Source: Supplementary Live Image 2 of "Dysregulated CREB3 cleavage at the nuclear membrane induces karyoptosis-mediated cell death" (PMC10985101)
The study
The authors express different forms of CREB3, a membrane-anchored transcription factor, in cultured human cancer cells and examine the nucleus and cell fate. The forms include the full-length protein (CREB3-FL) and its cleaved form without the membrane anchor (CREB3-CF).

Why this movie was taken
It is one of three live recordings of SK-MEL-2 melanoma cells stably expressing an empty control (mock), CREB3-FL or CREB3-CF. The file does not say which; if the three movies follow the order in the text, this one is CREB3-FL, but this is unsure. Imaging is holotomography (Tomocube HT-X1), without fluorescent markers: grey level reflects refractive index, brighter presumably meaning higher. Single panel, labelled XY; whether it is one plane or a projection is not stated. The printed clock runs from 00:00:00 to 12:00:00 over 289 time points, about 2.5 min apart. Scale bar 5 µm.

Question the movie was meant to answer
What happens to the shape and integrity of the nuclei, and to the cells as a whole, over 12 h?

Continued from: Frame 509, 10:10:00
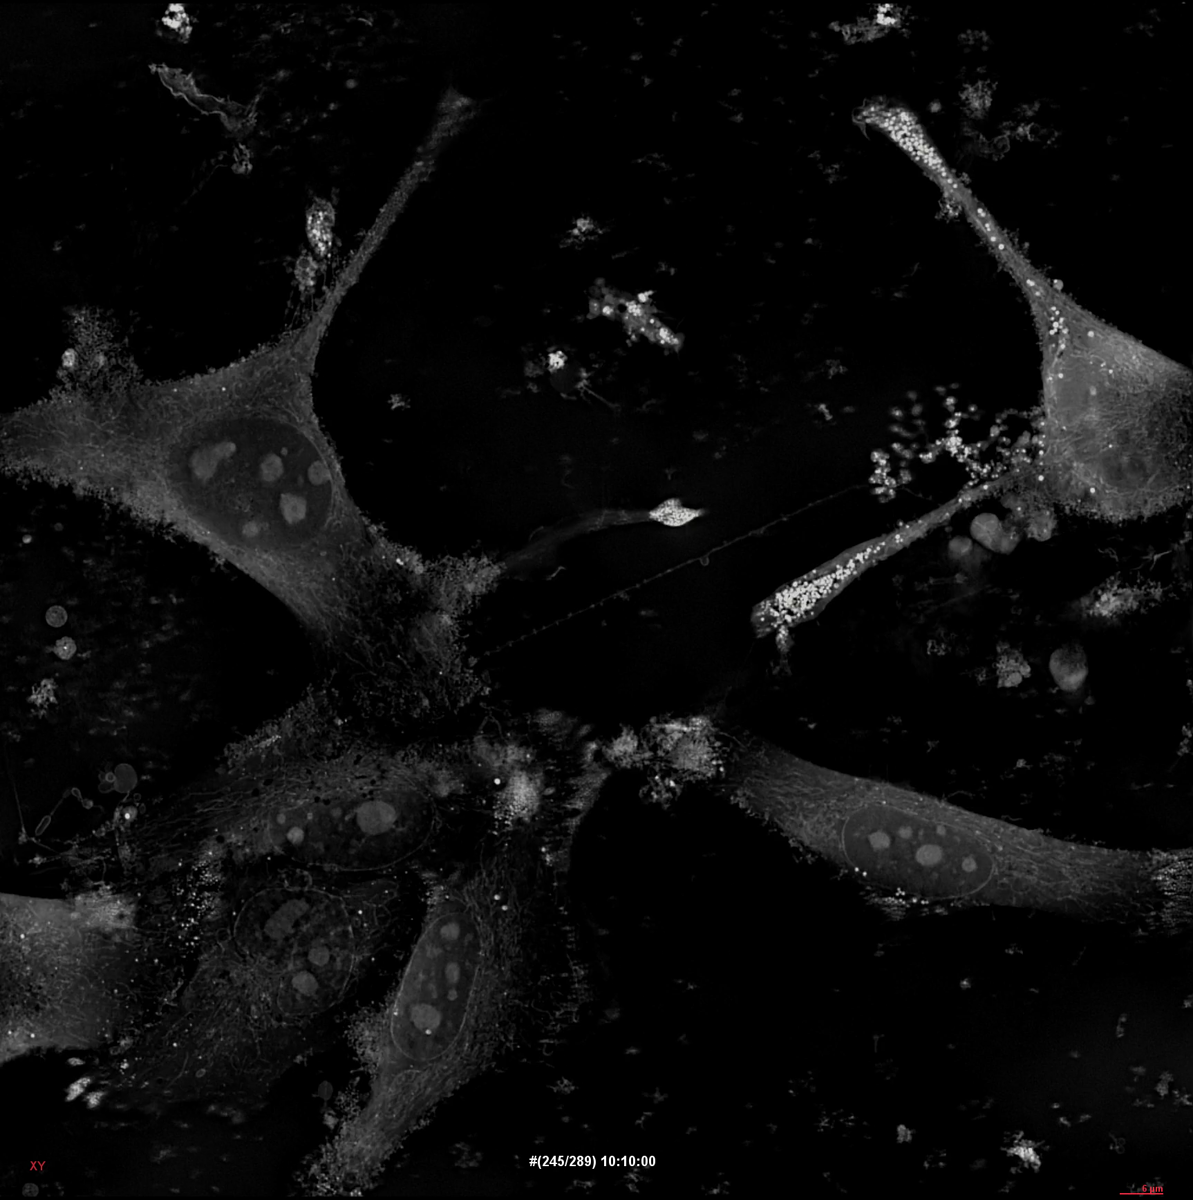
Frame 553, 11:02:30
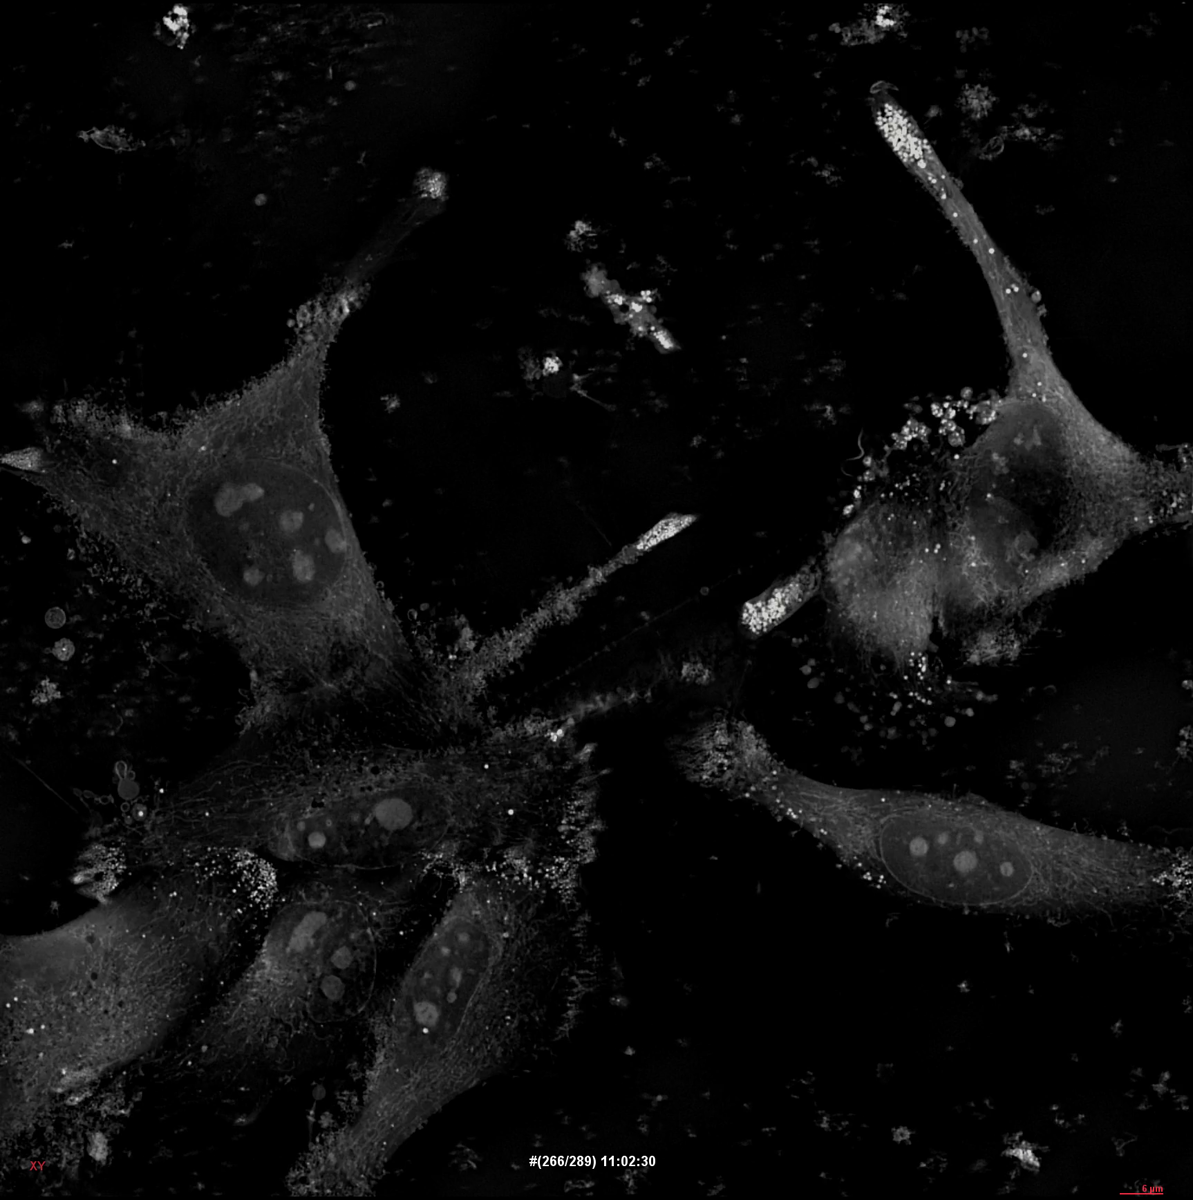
The rounded cell survives and respreads, so the spheres were surface blebs on a body partly outside the imaged plane rather than apoptotic fragments. It reattaches as a granular disc by 10:20, spreads rapidly with blebs around its edge at 10:27–10:45, and by 11:02 is flat, leaving small vesicles beneath it. Several dense spots, possibly new nucleoli, appear in it from about 10:40. Loss of processes, half an hour as a rounded body, blebbing and respreading match the lowest cell's division closely, so a second mitosis is plausible; I saw no cleavage and cannot identify a second daughter.

The upper cell also flattens. At 11:00 one continuous oval rim about 25 µm long encloses two groups of irregular nucleoli, so this is a single large nucleus; at 11:02 overlying cytoplasm crosses it and makes it look double. It is intact where it can be followed.

The triangular cell's upper arm recoils about 25 µm between 10:20 and 10:37, then regrows most of the way. Its nucleus shifts about 7 µm away from that arm, rim intact. The right daughter advances about 4–5 µm behind a narrowing rear, also without rupture.

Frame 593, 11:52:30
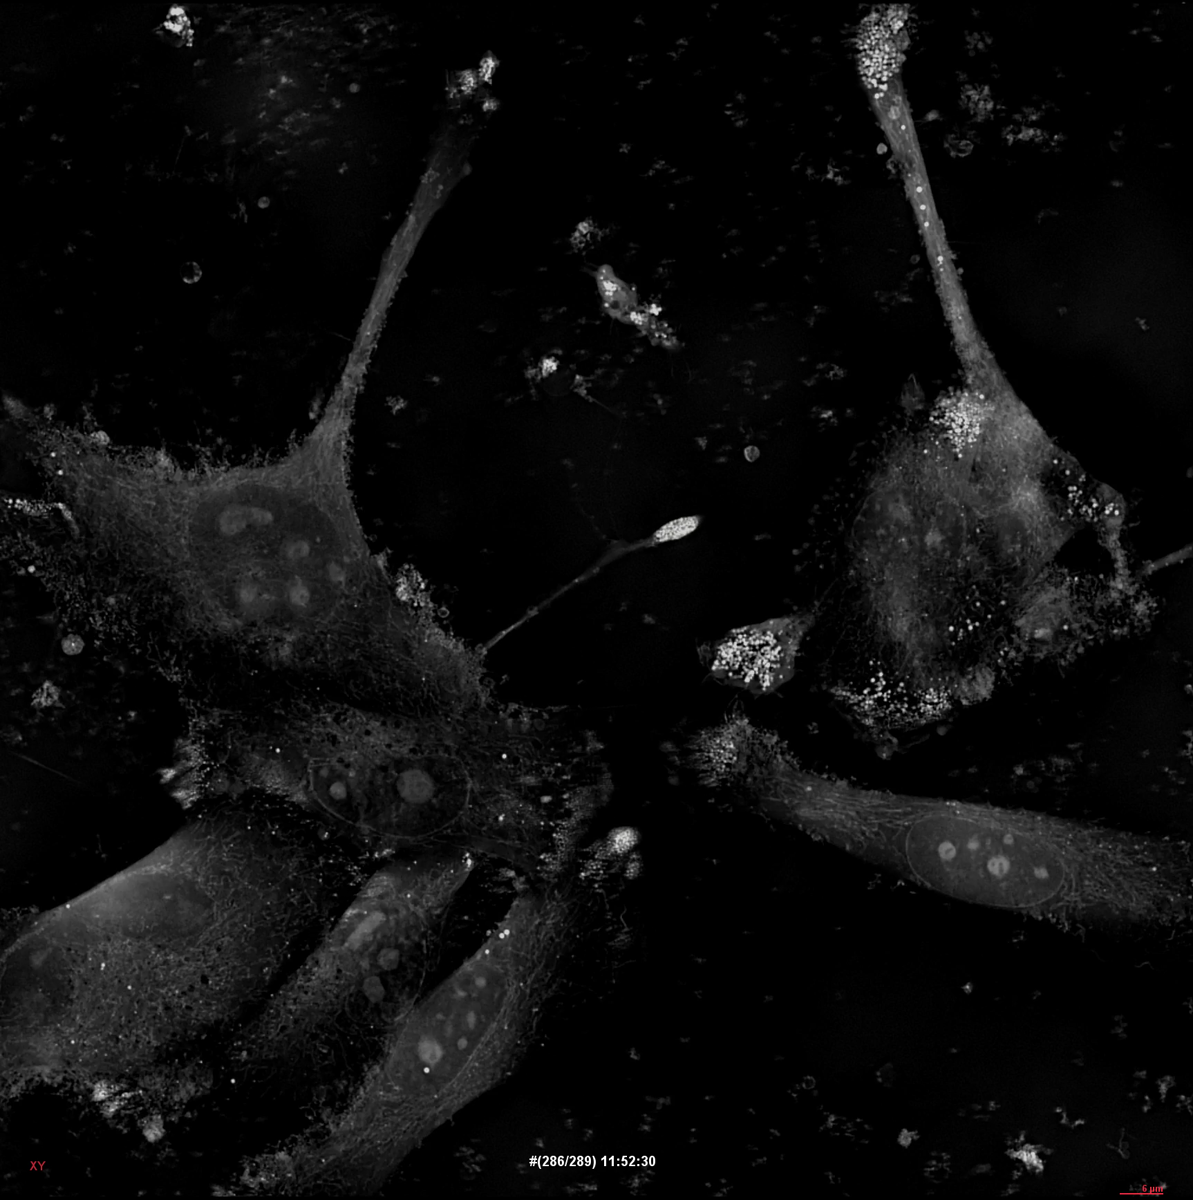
The respread cell and the upper cell recover into a flat, mobile sheet, which argues further against death. The cleft between them is lost by about 11:35 and fine threads, probably mitochondria, fan through the sheet. Two overlapping cells are most likely, because the upper cell's own large nucleus was followed to about 11:25 beside the respread cell's; fusion is not excluded. On the respread side a faint nuclear area with several nucleoli shows, without a rim clear enough to judge its integrity. Vesicles along the upper edge gather into a compact cluster at the long process's base, perhaps by inward transport. The granular foot stays narrow until about 11:35, then fans out as the opposite arm thins and frays, fitting redistribution of adhesion and tension.

The triangular cell extends its upper arm about 15 µm, its nucleoli in register. The remaining granular strand thins to a thread that now meets this cell's corner, so I may have misassigned it to the lower-left cell.

The upper lower-left nucleus shows a continuous rim, as does the right daughter's, which advances 3–4 µm. The indented nucleus shifts about 5 µm in a narrowing cell; its rim is indistinct, though one lobe is still outlined around 11:27. Nearly 12 h show one clear division, perhaps a second, and no clear nuclear rupture, which does not identify the CREB3 form.

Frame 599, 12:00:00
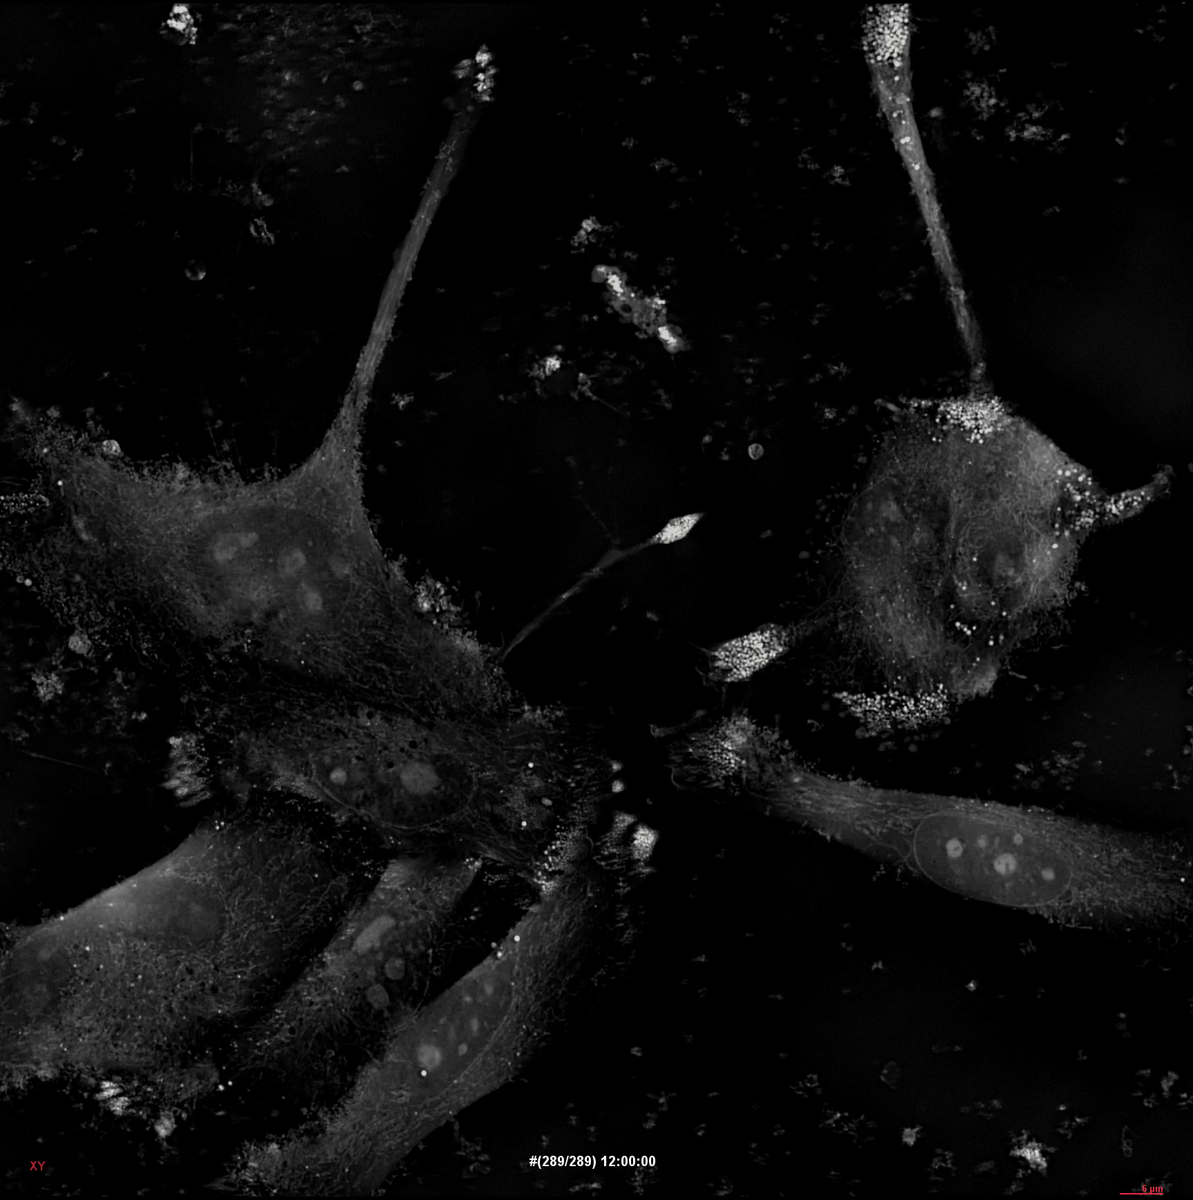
The sheet formed by the respread cell and upper cell contracts again, so its recovery includes fresh tension rather than steady flattening. Its frayed lower arm loses its hold between 11:52 and 11:55 and is drawn in, leaving a granule-filled stump, which fits adhesion release. The sheet becomes a compact oval, the base of its long process narrows sharply, and the vesicle cluster there flattens into a band.

A lengthwise furrow now separates one side with a faint nucleus and nucleoli from another with a curved, possibly nuclear outline. Two apposed cells, each with its own nucleus, now fit best; one binucleate cell is less likely but not excluded, and neither rim is clear enough to judge.

The right daughter keeps a smooth, continuous rim. Other rims soften while nucleoli stay distinct, more consistent with defocus than rupture. Over 12 h, most traceable nuclei moved, rotated, creased or deformed reversibly, and one kept a stable notch, with one clear division, perhaps a second, and no demonstrated rupture or death of a nucleated cell. The CREB3 form remains unidentified.

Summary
These SK-MEL-2 cells migrate by extending processes, contracting and releasing their rears, and the nucleus withstands the resulting forces. From 00:00 to 04:00, nuclei slide through elongated cells, often about 10–20 µm between notes, and the triangular cell's nucleus rotates back and forth with its nucleoli in register. Cytoskeletal pull on the envelope probably drives both movements, while the lamina is known to help nuclei resist such strain. A waist, dents and tapering appear and reverse; the central nucleus is crossed by sharp creases at about 07:25–07:40, as its cell contracts, and loses them by about 08:00. Arms lengthen slowly but recoil within minutes, as at 01:22, 05:20 and 06:52, which fits adhesion failure under tension.

The lowest cell rounds at about 04:17 as its nucleoli dissolve, is furrowed at 04:45 and two bodies by 04:47, and its products respread with rimmed nuclei by 06:47, so it divided. A second cell, probably the central one, contracts from 09:02, drops its processes at 09:25–09:30, blebs at 10:10 and respreads by 11:02; mitosis is plausible, but no cleavage was seen. A small tethered body, with no nucleus visible, vacuolates at 02:20 and collapses by 02:55, keeping one large vacuole for hours.

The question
This movie answers partly. Traceable nuclei show no demonstrated rupture or loss of contents over 12 h, and nearly all deformation is reversible. Frames at 00:00, 02:35 and 09:25 show continuous rims around distinct nucleoli; 05:30 shows a rounded division product rebuilding its nucleus, 11:00 the upper cell's large nucleus within one oval rim, and 09:25 and 12:00 the right daughter's smooth nucleus. One lower-left nucleus is lastingly irregular: it keeps a deep notch and 3–4 µm round, rim-bounded bodies from early in the movie, before the incoming cell reaches it. Those bodies could be micronuclei, blebs or vesicles. The cells stay motile, and no nucleated cell is shown to die. In the study's third recording, by contrast, two cells disappear and leave granular residue. A review reports that full-length CREB3 tethers chromatin at the inner nuclear membrane, whereas excess cleaved form causes envelope rupture and cell death (PMC12652670); the intact nuclei here therefore fit the control or CREB3-FL better than CREB3-CF, but cannot separate the first two. Several nuclei blur or reach the edge of view, small or brief ruptures could be missed without a marker, and one field could miss an infrequent effect.

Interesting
First, the dividing cell's beaded remnant becomes the arm along which the right daughter respreads (04:55–06:47), and the left daughter settles at the mother's old tail tip. Daughters elsewhere are known to respread along retraction fibres that preserve the mother's shape (PMC7614879), and that probably happens here. I am fairly sure of the reuse but not of its cause. Imaging integrins and membrane through mitosis, then laser-cutting the remnant, would test it.

Second, the triangular cell's nucleus turns about 80° in roughly 12 min from 01:25, then stops; the granular strand beside it collapses in the same minutes, just after an arm recoils. Its earlier turns had reversed direction. Unbalanced forces from microtubule motors or actin could drive this. Rotation is well supported; the link to strand collapse or recoil is a guess. Cutting arms with and without dynein inhibition or LINC disruption, while tracking nucleoli, would test it.

Third, retracting or thinning processes end in dense granule packs, still present at 12:00. Volume loss could simply crowd lipid droplets or lysosomes there, or the cell could be sorting them for shedding. Enrichment is clear; identity and purpose are not. Lipid-droplet, lysosome and migrasome markers with volume measurements would distinguish these.

